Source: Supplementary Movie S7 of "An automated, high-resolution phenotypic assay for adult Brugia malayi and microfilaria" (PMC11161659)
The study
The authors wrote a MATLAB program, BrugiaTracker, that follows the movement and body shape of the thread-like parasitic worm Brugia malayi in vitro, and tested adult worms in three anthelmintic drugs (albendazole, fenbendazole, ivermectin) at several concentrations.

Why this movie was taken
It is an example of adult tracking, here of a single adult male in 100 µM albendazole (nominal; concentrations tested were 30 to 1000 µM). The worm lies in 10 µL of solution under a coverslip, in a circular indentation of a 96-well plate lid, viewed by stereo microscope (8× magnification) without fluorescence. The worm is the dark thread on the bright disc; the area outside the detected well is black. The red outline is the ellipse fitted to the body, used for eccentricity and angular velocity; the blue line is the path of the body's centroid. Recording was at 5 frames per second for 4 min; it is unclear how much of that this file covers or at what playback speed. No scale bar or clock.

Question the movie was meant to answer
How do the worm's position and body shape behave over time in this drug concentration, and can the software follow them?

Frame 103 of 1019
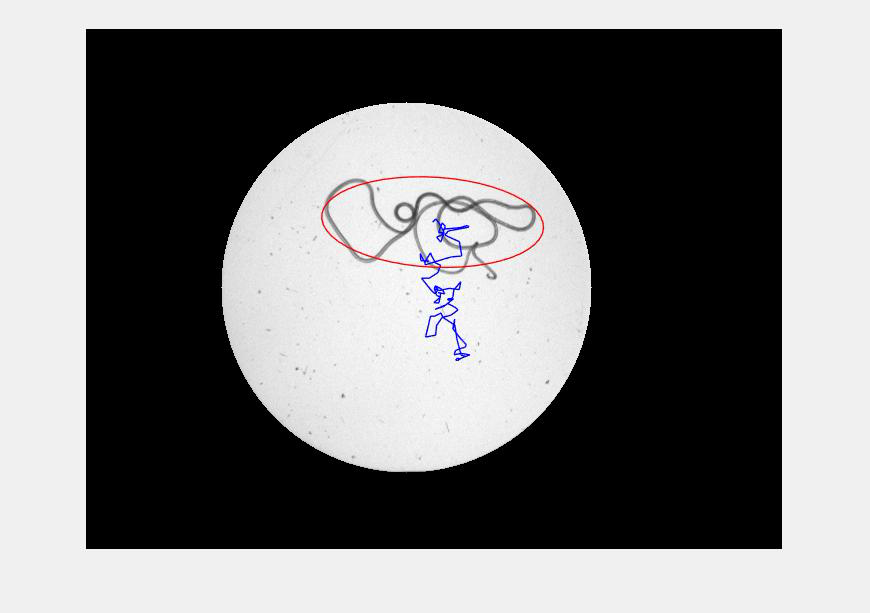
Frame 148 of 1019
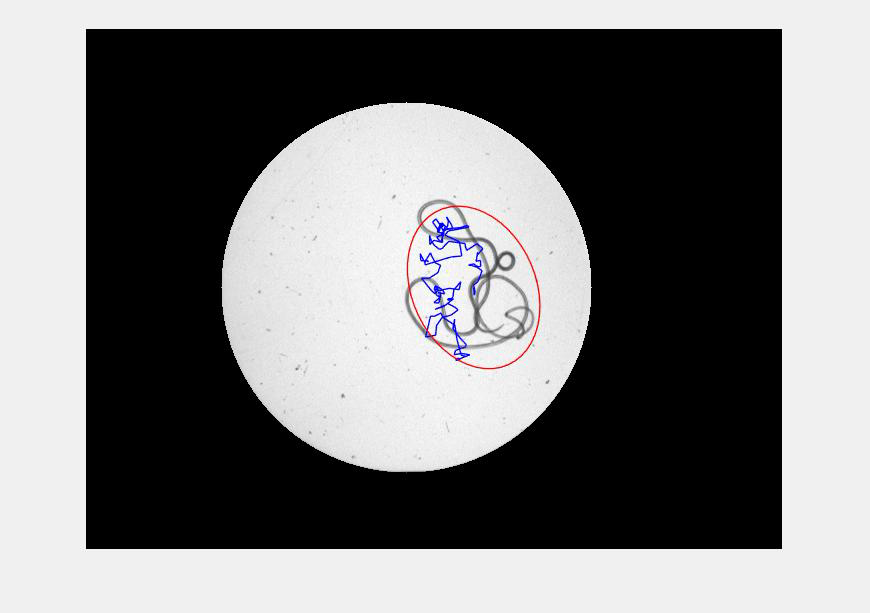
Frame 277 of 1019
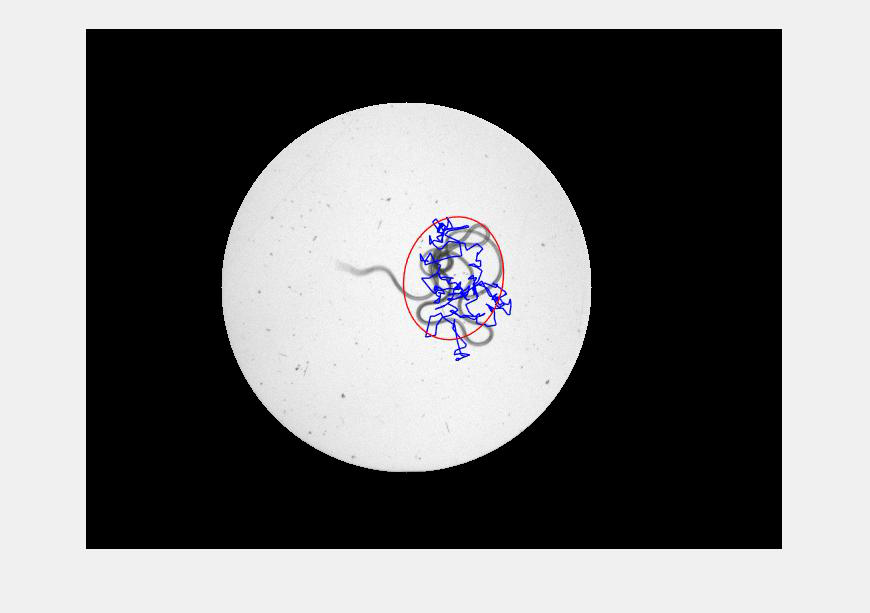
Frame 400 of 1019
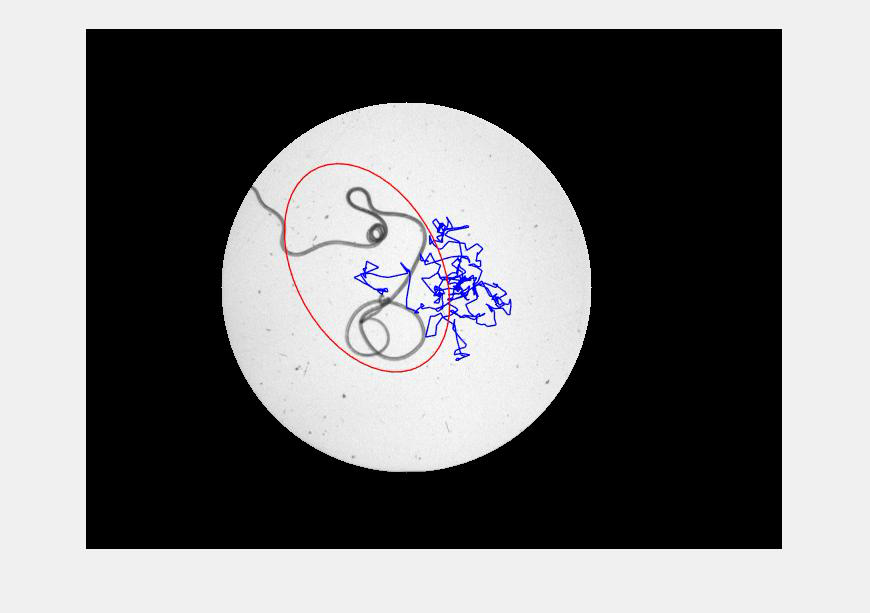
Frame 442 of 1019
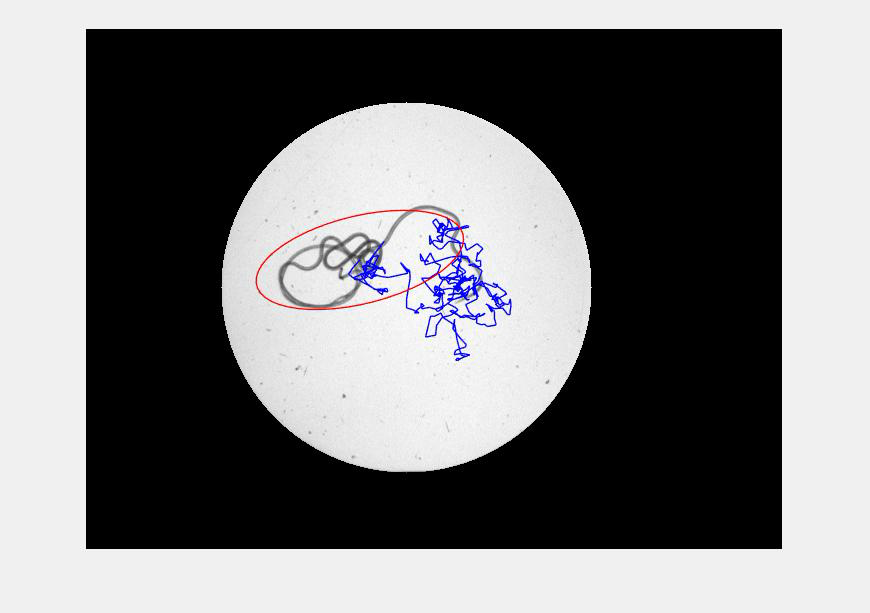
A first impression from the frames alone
One small ring may be a single long-lived structure held at roughly the same body position for several hundred frames. A tight ring appears in most sampled frames from 103 to 494 (for example 117, 148, 175, 204, 233, 291, 349, 378, 400, 463, 469), while the rest of the body is repeatedly knotted and thrown open. Where the strand can be followed (378, 400, 463, 465), the ring lies a broadly similar arc length behind the tapered end, by eye about a well radius or somewhat more. Muscle-driven bends normally travel or reverse, so a loop that stays with the same tissue would need a topological lock (twist that cannot escape until an end rotates) or a local patch of sustained contraction or softer body wall. The notes treat the rings mostly as separate episodes; continuity and a fixed material position are new inferences. Gaps between samples mean the ring could have been lost and re-formed.

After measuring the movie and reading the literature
Recurring loops in a thread-like parasitic worm
In one film of a thread-like parasitic worm that balls up and stretches out, a coil appears again and again about a third of the way along its body and is later joined by a second coil, but whether it is one lasting coil could not be traced, and an undrugged worm makes similar loops.

The first reader proposed that one small ring in this worm is a single long-lived structure held at one place on the body. The decisive test, following it without a break from 103 to 494, could not be completed: the worm is a dense tangle at about 241-327, and there is no position measurement between 233 and 367. What remains is a partial case from one animal.

I viewed every decoded frame from 97 to 577. A ring or loop is visible in most frames from 101 to 493, on a continuous strand. It is not always tight: at 107-113, 121-133, 195-197 and 215-223 it widens or stretches, and at 111 and 217-219 I cannot show that the strands still cross. Nor is it always single. Two neighbouring rings are plain from about 363 to 381; they then appear to stack into the thick coils at 389-399 and 445-467.

I traced the body from the tapered tip to the first ring in 15 legible frames. Five early frames give 287 px (SD about 12). Ten late frames give 199 px (SD about 13). Against the proposal, the first ring met from the tip is therefore about a tenth of the body (about 895 px) nearer the tip. But in the two late frames where it could be placed, a second, tailward ring lies at 262 and 264 px, near the early site. The simplest reading is that the early site kept or regained its loop and another formed ahead. Turning sense is the same in 12 of 13 frames; 405 is indeterminate and 453 weak.

The cause is untested. In a thin layer under a coverslip, planar bending alone cannot remove a self-crossing, so persistence would need no special tissue. The loop's changes of size argue against a local contracture. A habitual bend that re-forms at the same site fits about as well, since hairpin phases allow it and turning sense would also stay constant.

The untreated worm makes looser loops near its tapered end, some of which reopen. The ivermectin worm shows no such ring in sampled frames. Position was measured in neither, so no drug effect can be claimed.

The paper mentions 'distinct knots' but describes only whole-body measures; Fig. 1 shows still postures with loops, and I could not see Figs 2-5 as pictures. Same-handed winding is known in tangling annelid worms; C. elegans coils are described as curvature pulses. What is left as new is modest: body position, turning sense and number of loops in one filarial worm, from hand-placed, unblinded traces.

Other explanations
1. Re-formation at a preferred site by a habitual same-side bend. FOR: hairpin phases at 107-113 and 215-223; control loops that open and return; constant turning sense fits this as well. AGAINST: nothing decisive. About 40%, equal to the main reading.

2. One ring slid tipward by about 90 px and the tailward one is new. FOR: 287 to 199 px. AGAINST: a ring lies near the old position in 2 of 2 late frames. About 13%.

3. Local sustained contraction or softened wall. FOR: site roughly constant within each period. AGAINST: the loop widens to a large circle or hairpin and tightens again; a neighbouring stretch also forms a ring. About 4%.

4. Albendazole effect. AGAINST: loops in the control and in several rows of Fig. 1; 100 µM is below the reported IC50 of about 290-333 µM. There is one worm per condition, so an effect on loop lifetime is untested.

5. Chance overlap or artefact. AGAINST: a continuous strand runs through the rings over many consecutive decoded frames, e.g. 363-405, 445-467. Under 3%.

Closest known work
PMC11161659 (source, opened): nearest. Same movie, same convoluted worms with 'knots'. Left as new: body position, turning sense and number of loops over time, in one worm.

PMC10523214 (review of entangled worm blobs, opened): a head that keeps turning one way makes loops of the same handedness and tangles; frequent switching untangles. Same: same-handed winding. Differs: groups of annelids, linking between worms, not one nematode's self-loop.

PMC5030097 (C. elegans coiled shapes, opened): self-occluding omega and delta turns described as a head-curvature pulse added to the body wave. Same: self-crossing nematode body. Differs: turns, not a loop that recurs at one body site.

PMC4595081 (C. elegans coiler detection, abstract only): single-frame detection, no persistence.

Six searches returned no paper on lifetime or body position of a self-loop in adult filariae; the search covers titles and abstracts of open papers only.

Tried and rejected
- Automatic small-round-hole detector on all three adult movies: failed its positive control (0 for frames 201-250, where rings are plainly visible) and probably responded to the growing blue overlay. All its numbers, including 0 for S8, were discarded.
- Mis-centred contact sheets not used for measurement; a check printed nothing; a check ended in an error after two of its three sheets.
- 115, 117, 187, 189: ambiguous crossings or body outside the visible disc, so left out; this selects legible frames.
- Tracing through about 241-327: not possible.
- Closer check of 427-525: not shown, picture limit reached.
- Not run: blinded repeat tracing; arc length and turning sense in S6 and S8; which strand is on top at crossings.

